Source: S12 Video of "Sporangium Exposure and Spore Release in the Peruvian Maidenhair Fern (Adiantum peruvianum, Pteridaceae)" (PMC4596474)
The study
The authors film the structures involved in spore liberation in greenhouse-grown Adiantum peruvianum, from the flaps that carry the sporangia to single sporangia, and analyse how they move. A sporangium is a small stalked capsule (about 310 µm long, 232 µm thick) with a ring of 17–19 cells, the annulus; spores are about 50 µm across.

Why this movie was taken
It follows annulus movement in one drying sporangium, at a lower recording speed than the other high-speed movies. The sporangium was gripped at its stalk with tweezers, in air (22–25 °C, 50–60% relative humidity). Single greyscale transmitted-light-like view, no stain or fluorescent marker; objects appear as dark silhouettes. Recorded at 1000 frames per second (1 ms per recorded frame); the file seems to hold many duplicate frames, so real time per file frame is unsure. No printed clock or scale bar.

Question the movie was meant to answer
How do the position and curvature of the annulus change over the recording, and at what pace?

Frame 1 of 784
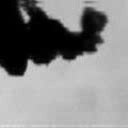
The fern sporangium is a single-use catapult powered by water loss. Its annulus, a row of 17–19 dead, water-filled cells, has thick inner and radial walls but thin outer walls. From work on fern sporangia generally, evaporation through the outer walls puts the trapped water under tension, which pulls those walls inward and draws the radial walls together. The outer side of the row shortens, so the capsule tears open and the annulus straightens and then bends backward, storing elastic energy in its walls. When the tension exceeds what the water can bear, vapour bubbles form and the annulus snaps back, throwing spores. In other ferns a rapid recoil is followed by slower relaxation as water moves through the walls. This recording asks how annulus position and curvature change, and how fast.

Here the sporangium has already torn open and its annulus is bent sharply backward, the loaded pose that other sporangia of this species take just before firing. The upturned lobe at the free end is most likely the apical cup, the half of the capsule wall carried by the annulus tip; the scalloped dark parts nearer the held base are probably the basal cup and torn side wall. Spores cling to both cups during loading in this species, and the angular bumps on the apical cup's open side have about the size expected of spores, though torn wall could look the same. Water tension is invisible here, and how long the loading took was not recorded.

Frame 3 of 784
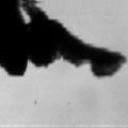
The annulus has probably just fired. Between these frames its free end swings from turned back above the arm to hanging below it, and the sharp backward bend opens into a nearly straight arm, while the held base barely shifts. This change is therefore bending within the annulus, not movement of the tweezers. So large a reversal fits elastic recoil after cavitation better than gradual drying: vapour bubbles would release the water tension, letting the bent walls spring back. The bubbles themselves are not visible. At 1000 frames per second the swing takes at most about 2 ms if no recorded frame was dropped; faster recordings of this species show the first recoil over within some tens of microseconds, so this one is far too slow to resolve it.

The throw probably fell in the same gap. The angular bumps on the apical cup's open side are gone, leaving a smooth, partly translucent cup still attached at the tip. Two small dark particles now float free below the arm. They are only about a third as wide as a spore should be relative to the cup, so they are more likely wall fragments torn off by the recoil, and no spore itself is caught in flight. The smooth upper margin is the annulus's outer face, and the cups lie on its inner side. The arm has not closed, so recoil is incomplete or still under way.

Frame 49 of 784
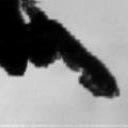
The annulus has passed from its snap into a slower relaxation. Its free end keeps curling toward the inner side, but the steps shrink smoothly, to about a quarter of their first size by the end. The outer face changes from slightly concave to convex near the tip, while the base stays put, so the distal annulus is regaining its closing curvature by bending within itself. The two small particles seen just after the snap sink about half a cup's width and are gone within the first few file frames. They confirm that loose material was shed at the recoil, but they are too small to be whole spores, and nothing else leaves.

This slowing supports the staged recoil with a built-in brake described in other ferns (reviewed in PMC9039801). There, cavitation releases part of the stored energy almost at once, then closure is thought to be damped as water is squeezed through the porous, deformed walls, with some viscous loss in the wall material. Such wall drag is probably what brakes this arm, although air drag on the end lobe could contribute; wall water cannot be seen here.

The lobe, the apical cup, turns with the arm and stays attached. Its pale patches suggest thin wall, as in an emptied cup, though a few retained spores cannot be excluded. Closure remains incomplete.

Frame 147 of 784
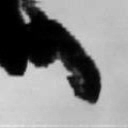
The annulus keeps closing smoothly, now as a decelerating creep. Its free end swings inward by steps that shrink steadily to less than half, about a third by the change in its outline, with no visible rebound or overshoot. Curvature also spreads: the convex bend that was mainly near the tip now reaches back along the middle of the outer face, while the gripped base stays still. Many annulus cells are therefore probably regaining shape together rather than one hinge folding.

Motion without ringing suggests that damping, not inertia, sets the pace, and the steady slowing is what falling elastic drive against that damping would give. This fits elastic walls re-expanding against water seeping through their pores and against viscous wall material, as proposed for other ferns. Fresh cavitation in single cells might add jerks; none is obvious, though brief ones could be missed.

The distal annulus now stands out as an even dark band beside the paler attached lobe, strengthening the reading of the lobe as partly thin capsule wall. No spore visibly leaves.

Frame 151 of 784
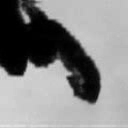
The annulus barely changes over this short interval. The attached lobe and outer face near the tip shift inward by at most a sliver, in the same direction as the earlier creep but close to the limit of what the silhouette resolves, while the arm's curvature and the gripped base stay the same. Background brightness dips briefly across the whole field, including far from the sporangium, so it reflects illumination or encoding and not a change in the annulus cells.

This near-stillness fits a slow, damped relaxation in which little shape is recovered over a few file frames. It gives no sign of a fresh jerk from further cavitation or of rebound. It cannot show that the annulus has reached its resting shape, because duplicated frames could make a slow movement look paused. The arm is still open, and no spore visibly leaves.

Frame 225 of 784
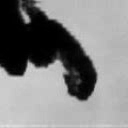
The annulus is still relaxing, so the near-standstill in the last note was not its resting shape. Its free end curls further inward in small steps of the same direction, easing somewhat toward the end, without rebound or a clear jerk. The gripped base and the nearest part of the outer face stay put, while the distal half bends more tightly and carries the attached lobe toward the scalloped mass on the inner side.

The distal annulus cells are probably recovering most of the shape at this stage, with their outer walls slowly re-expanding as water redistributes in the walls and the wall material yields. The basal cells may already have relaxed, or may be restrained by the stalk and tweezers. The end changes from pointed to blunt, which could be distal cells rounding out or a slight twist of the lobe out of plane.

The lobe keeps its pale patches, and no spore visibly leaves. The arm remains open.

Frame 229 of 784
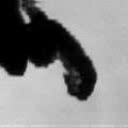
The annulus holds essentially the same shape over these few file frames: the curve of its outer face, the gap between the attached lobe and the scalloped inner mass, and the gripped base all match the previous view. Any inward shift near the tip is too small to separate from noise in the silhouette's edge.

This is what a strongly damped relaxation should look like over so short a stretch, with the outer walls probably still re-expanding too slowly to resolve. It does not show that the annulus has settled. An earlier near-standstill of similar length was followed by more closure, and duplicated frames could hide slow creep here too. The steadiness does argue against rebound, or a further cavitation strong enough to move the arm visibly, within this interval. The lobe stays attached and no spore visibly leaves.

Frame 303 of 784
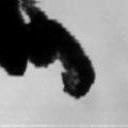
The annulus is still closing, but only as a slow creep, confirming that the last near-standstill was a short sample of continuing relaxation. Its free end curls a little further inward in small, fairly even steps, with no rebound or sudden jerk, while the gripped base and basal half of the outer face keep their shape. The bend therefore tightens mainly near the tip, carrying the attached lobe slightly inward and up toward the stalk.

This fits a damped process in which a little remaining elastic energy drives distal outer walls that are probably still re-expanding against water moving through their pores and viscous wall material. Continued drying could also alter the walls, but the silhouette cannot separate these contributions.

The lobe's pale patches turn with the arm as a unit, supporting attached capsule wall. A small spur at its lower inner corner stands out more, probably because the torn edge has rotated into profile. No spore visibly leaves, and the arm remains open.

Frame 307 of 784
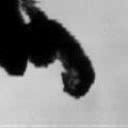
The annulus holds its shape over these few file frames. The curve of its outer face, the notch between the arm and the scalloped inner mass, and the attached lobe with its spur all match the previous view, and the gripped base is still. The brief dimming affects the whole field, so it says nothing about water or vapour in the annulus cells.

As with the earlier short pauses, both of which were followed by more closure, this is compatible with walls still re-expanding too slowly to resolve, but it cannot tell slow creep from a resting shape, especially with duplicated frames. It does show no rebound, and no fresh recoil large enough to move the arm. The arm therefore remains open and only partly re-curved, and no spore visibly leaves.

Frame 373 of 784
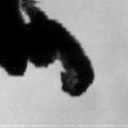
The annulus is still relaxing, so the last pause was again too short a sample to show its resting shape. Over this longer interval its free end creeps slightly further inward and up toward the stalk, in steps barely resolvable one by one, with no jerk or rebound. The basal half and gripped base do not move, so the remaining recovery is confined to the distal cells.

This is probably the tail of the damped phase: as the distal walls approach their unstressed shape, less elastic energy is left to push against wall water and viscous wall material. Drying of the walls could also contribute to so slow a movement.

The lobe's lower spur blends back into its outline, its end becomes blunter and its pale patches dim a little. A slight turn of the attached capsule wall would explain all three, though compression may contribute to the dimming. No spore visibly leaves, and the arm remains open.

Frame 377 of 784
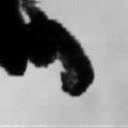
The annulus does not visibly move over these few file frames. Its outer face, the notch on its inner side, the attached lobe and the gripped base all keep their places, and a brief dimming of the whole field says nothing about the water or vapour in its cells.

The creep over the preceding longer interval was clear in total but barely resolvable step by step, so stillness over so short a sample is expected if the distal walls are still slowly re-expanding. It would look the same if their remaining elastic recoil had nearly come into balance with the resistance of the deformed wall material. Duplicated frames add to that uncertainty. What can be said is that no rebound and no further recoil large enough to shift the arm occurs here. The annulus is still only partly re-curved, its attached lobe is retained, and no spore visibly leaves.

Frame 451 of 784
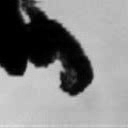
The annulus is still creeping closed, so the stillness in the last note was not yet a resting shape. Over this longer interval its free end curls slightly further inward and toward the stalk, in steps too small to time one by one, with no jerk or rebound. The basal half and gripped base keep their outline, so the bending is still confined to the distal cells.

Such a long, smooth tail suggests that little elastic energy remains, and that viscous wall material and water moving through the walls probably let it go only gradually. Continued wall drying remains an alternative, because water cannot be seen here.

The attached lobe moves with the arm, and its lower inner corner forms a small spur again. That weakens the earlier idea that a turn of the capsule wall had hidden the spur; limited edge resolution may explain its coming and going. The arm remains open, and no spore visibly leaves.

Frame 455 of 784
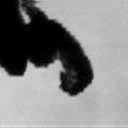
The annulus does not visibly move over these few file frames. The curve of its outer face, the notch between the arm and the scalloped inner mass, the attached lobe with its small spur and the gripped base all match the previous view, and the brief dimming affects the whole field rather than the sporangium.

Each earlier pause of this length was followed by more inward creep, so this one probably also samples a relaxation too slow to resolve, with the distal walls giving up their last elastic energy against viscous wall material and wall water. A true resting shape would look the same here, and duplicated frames could hide small steps. The stillness does exclude a rebound, or a further recoil large enough to shift the arm, in the views available. The annulus remains open and only partly re-curved, and no spore visibly leaves.

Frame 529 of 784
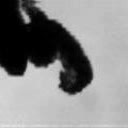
The annulus is still creeping closed, so the last pause again did not mark a resting shape. Over this longer interval its tip rises toward the stalk and the attached lobe shifts inward, each by about 3% of the lobe's width. That is small but well clear of the scatter in the silhouette's edge. The basal half, the scalloped inner mass and the gripped base stay in place, so the remaining bending is still confined to the distal cells.

Movement this small and free of jerks fits the late tail of a damped recovery. The outer face near the tip moves less than over the previous long interval, but the lobe swings in by almost as much, so the distal walls have not yet reached balance between residual elastic recoil and their own viscous resistance. Slow drying of the walls could add to it.

The small spur on the lobe persists throughout and moves with it, which favours a real torn edge of capsule wall over a resolution artefact. The arm remains open, and no spore visibly leaves.

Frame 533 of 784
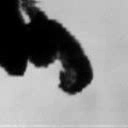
The annulus does not visibly move over these few file frames. Its outer face, the notch beside the scalloped inner mass, the attached lobe with its spur and the gripped base all match the previous view, and the brief dimming again covers the whole field.

The preceding longer interval brought a shift of only about 3% of the lobe's width, so no resolvable step is expected here, whether the distal walls are still slowly giving up elastic energy against viscous wall material and wall water or have come to rest. Duplicated frames leave that choice open. The pale area of the lobe looks slightly more patterned, but with its outline unchanged this is probably compression and not a change in the capsule wall. No rebound or further recoil large enough to shift the arm is seen. The annulus remains open and only partly re-curved, and no spore visibly leaves.

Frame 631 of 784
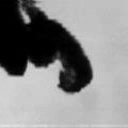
The annulus is still closing, slowly and mainly at its tip. Over this interval, the longest since the early closure, its tip rises by about 4% of the lobe's width and the lobe's spur shifts inward by about half as much. Both move in the direction of the earlier creep, with no jerk or reversal, and both movements are less than half the width of the silhouette's blurred edge, so they show only over many frames. The basal half, the scalloped inner mass and the gripped base stay put, so any remaining bending is confined to the distal cells.

This one-way shift shows slow creep, not true rest, across the time around the last pause. The lobe's inward swing has slowed since the previous long interval, while the tip's rise has not, so the last movement is an end that turns up more than it swings in. The distal walls are probably giving up the last of their elastic energy against viscous wall material, although wall drying could produce the same motion. Closure may therefore end well short of the original closed ring, perhaps because the walls are lastingly deformed or the attached capsule wall resists bending; the silhouette cannot distinguish these. The lobe stays attached, and no spore visibly leaves.

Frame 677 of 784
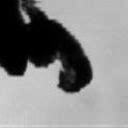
The annulus is close to rest but still settling. Its outer curve, the notch beside the scalloped inner mass and the gripped base look unchanged by eye, yet the lower edge of the tip ends slightly nearer the stalk and the lobe with its spur a trace further inward. Each shift is less than 1% of the lobe's width, while the basal outline does not move with them.

The tip now rises at only about a third of its pace in the preceding long interval, so the relaxation is fading and has not stopped. Probably the elastic recoil left in the distal walls is now nearly balanced by lasting wall deformation or by the stiffness of the attached capsule wall, and what remains leaks away against viscous wall material. No jerk suggests further cavitation. The annulus remains partly re-curved and open, and no spore visibly leaves.

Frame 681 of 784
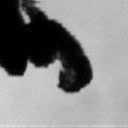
The annulus does not visibly move over these few file frames: its outer curve, the notch beside the scalloped inner mass, the attached lobe with its spur and the gripped base all match the previous view. The brief dimming covers the whole field, so it reports nothing about water or vapour in the annulus cells.

Because the preceding, much longer stretch brought a shift of less than 1% of the lobe's width, this short sample adds little. It is compatible both with distal walls at rest, their remaining recoil balanced by lasting deformation or by the stiffness of the attached capsule wall, and with the same fading creep. No rebound or further recoil large enough to shift the arm is seen, so nothing suggests that the annulus is loading again or that more cells are cavitating. It remains open and only partly re-curved, and no spore visibly leaves.

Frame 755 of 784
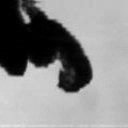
The annulus is almost at rest, still only partly re-curved. By eye its outer curve, the notch beside the scalloped inner mass, the attached lobe with its spur and the gripped base keep their places. Taken over the whole stretch, though, the tip's lower edge still rises by a little under 1% of the lobe's width, at about half the pace of the last long interval, while the scalloped inner mass and the gripped base do not follow. The relaxation has therefore slowed again and is approaching a limit, but is not seen to stop.

The recovery has thus run from an abrupt snap through ever slower closure toward a plateau, as expected if elastic recoil is first released by cavitation and then braked by wall water and viscous wall material. What holds the arm open is probably lasting wall deformation or stiffness of the attached capsule wall. Nothing suggests renewed loading or cavitation, and no spore visibly leaves.

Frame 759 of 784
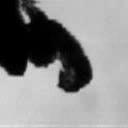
The annulus stays near its plateau, open and only partly re-curved. Over these few file frames its outer curve, the notch beside the scalloped inner mass, the attached lobe with its spur and the gripped base all match the previous view, and the brief dimming covers the whole field, so it reports nothing about water or vapour in the cells.

So short a sample adds little to the fading creep of the much longer stretch before it. It remains compatible with distal walls whose leftover recoil is balanced by lasting deformation or by the stiffness of the attached capsule wall, or with a creep too slow to resolve. The arm neither turns backward again, as renewed water tension would make it do, nor jerks inward, as further cavitation might; over so few frames, though, slow reloading would not show. No spore visibly leaves.

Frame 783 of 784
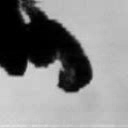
The annulus ends the recording at its plateau, open and only partly re-curved: its outer curve, the notch beside the scalloped inner mass, the attached lobe with its spur and the gripped base all keep their places. Any remaining creep is now no larger than the scatter of the parts that do not move, so relaxation has stopped or become too slow to resolve.

Across the movie, the annulus thus makes one abrupt reversal, then closes ever more slowly, increasingly by bending of its distal part, without visible rebound. That course fits elastic recoil triggered by cavitation, then braked by wall water and viscous wall material, as proposed for other ferns, although neither bubbles nor water can be seen here. Lasting wall deformation or stiff attached capsule wall probably keeps the arm from closing. The order of phases is clear, but any duplicated frames leave their true durations unsure. The throw itself is not resolved: spore-sized bumps vanished from the apical cup during the reversal and two small fragments were seen just after it, so the spores probably left in that gap, but none was caught in flight.

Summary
The fern annulus works as a water-driven catapult. In ferns generally, evaporation puts water in its dead cells under tension, bending the row backward and storing elastic energy in its walls. Cavitation releases that tension, and the arm springs back. Here, the already opened annulus is still bent back and loaded at frame 1, with the apical cup, its share of the capsule wall, at its tip. By frame 3 it has reversed to a nearly straight, hanging arm, a jump probably triggered by cavitation, although no bubbles are visible. Spore-sized bumps vanish from the cup in the same gap, and two fragments smaller than spores sink away in frames 3–5, so the throw probably happened there, although no spore is caught in flight. The arm then curls inward with shrinking steps to frame 49, keeps slowing smoothly through frames 147–225, and creeps ever more slowly to about frame 755, where movement fades into the measuring scatter. Water seeping through the walls and viscous wall material probably brake it. The arm stays open and the cup stays attached.

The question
The movie answers this partly. Position and curvature are clear: the annulus goes from bent backward (frame 1) to nearly straight (frame 3), then curves toward its inner side (frames 49–225), with later bending mainly in its distal half (frames 225, 377 and 631). Its gripped base stays put, so the motion is bending, not displacement by the tweezers. Relative pace is also clear: an abrupt jump, then continuous deceleration. Steps fall to about a quarter between frames 3 and 49 and to about a third between frames 49 and 147. Frames 225–377 bring about seven times the outline change of frames 631–783, although both intervals span 152 file frames. In the last stretch the tip rises by less than 2% of the cup's width, at a falling pace.

Absolute speed is only bounded. If no recorded frame was dropped, the jump takes at most about 2 ms and the whole recording at most about 0.8 s. The arm advances between successive sampled frames throughout early closure, so long runs of duplicates are excluded there, but doubled frames are not. There is no scale bar, and the jump is not resolved; faster recordings of this species show the first recoil over within some tens of microseconds.

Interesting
First, the distal annulus bends through most of the range, both backward in frame 1 and inward later, while the basal outline hardly changes. Distal cells may have more compliant walls, or tweezers and stalk may restrain the base. The pattern is clear; its cause is not. Tracking curvature cell by cell with different grips, and measuring wall thickness, would test this.

Second, closure fades out with the arm open (frames 631–783). Another sporangium of this species, filmed in real time, also stays open after firing, so this is not peculiar to one specimen. Lasting wall deformation or stiff attached capsule wall could hold it. I am fairly sure of the near-stall, unsure of the cause. Trimming away the cup, or rewetting the annulus and repeating the drying, would help separate them.

Third, one large reversal precedes smooth closure without visible later jerks, suggesting that most cells that mattered cavitated nearly together. This is tentative, since single-cell events may move the arm too little to see. Faster, higher-magnification imaging of bubbles, perhaps with acoustic recording, would test it.

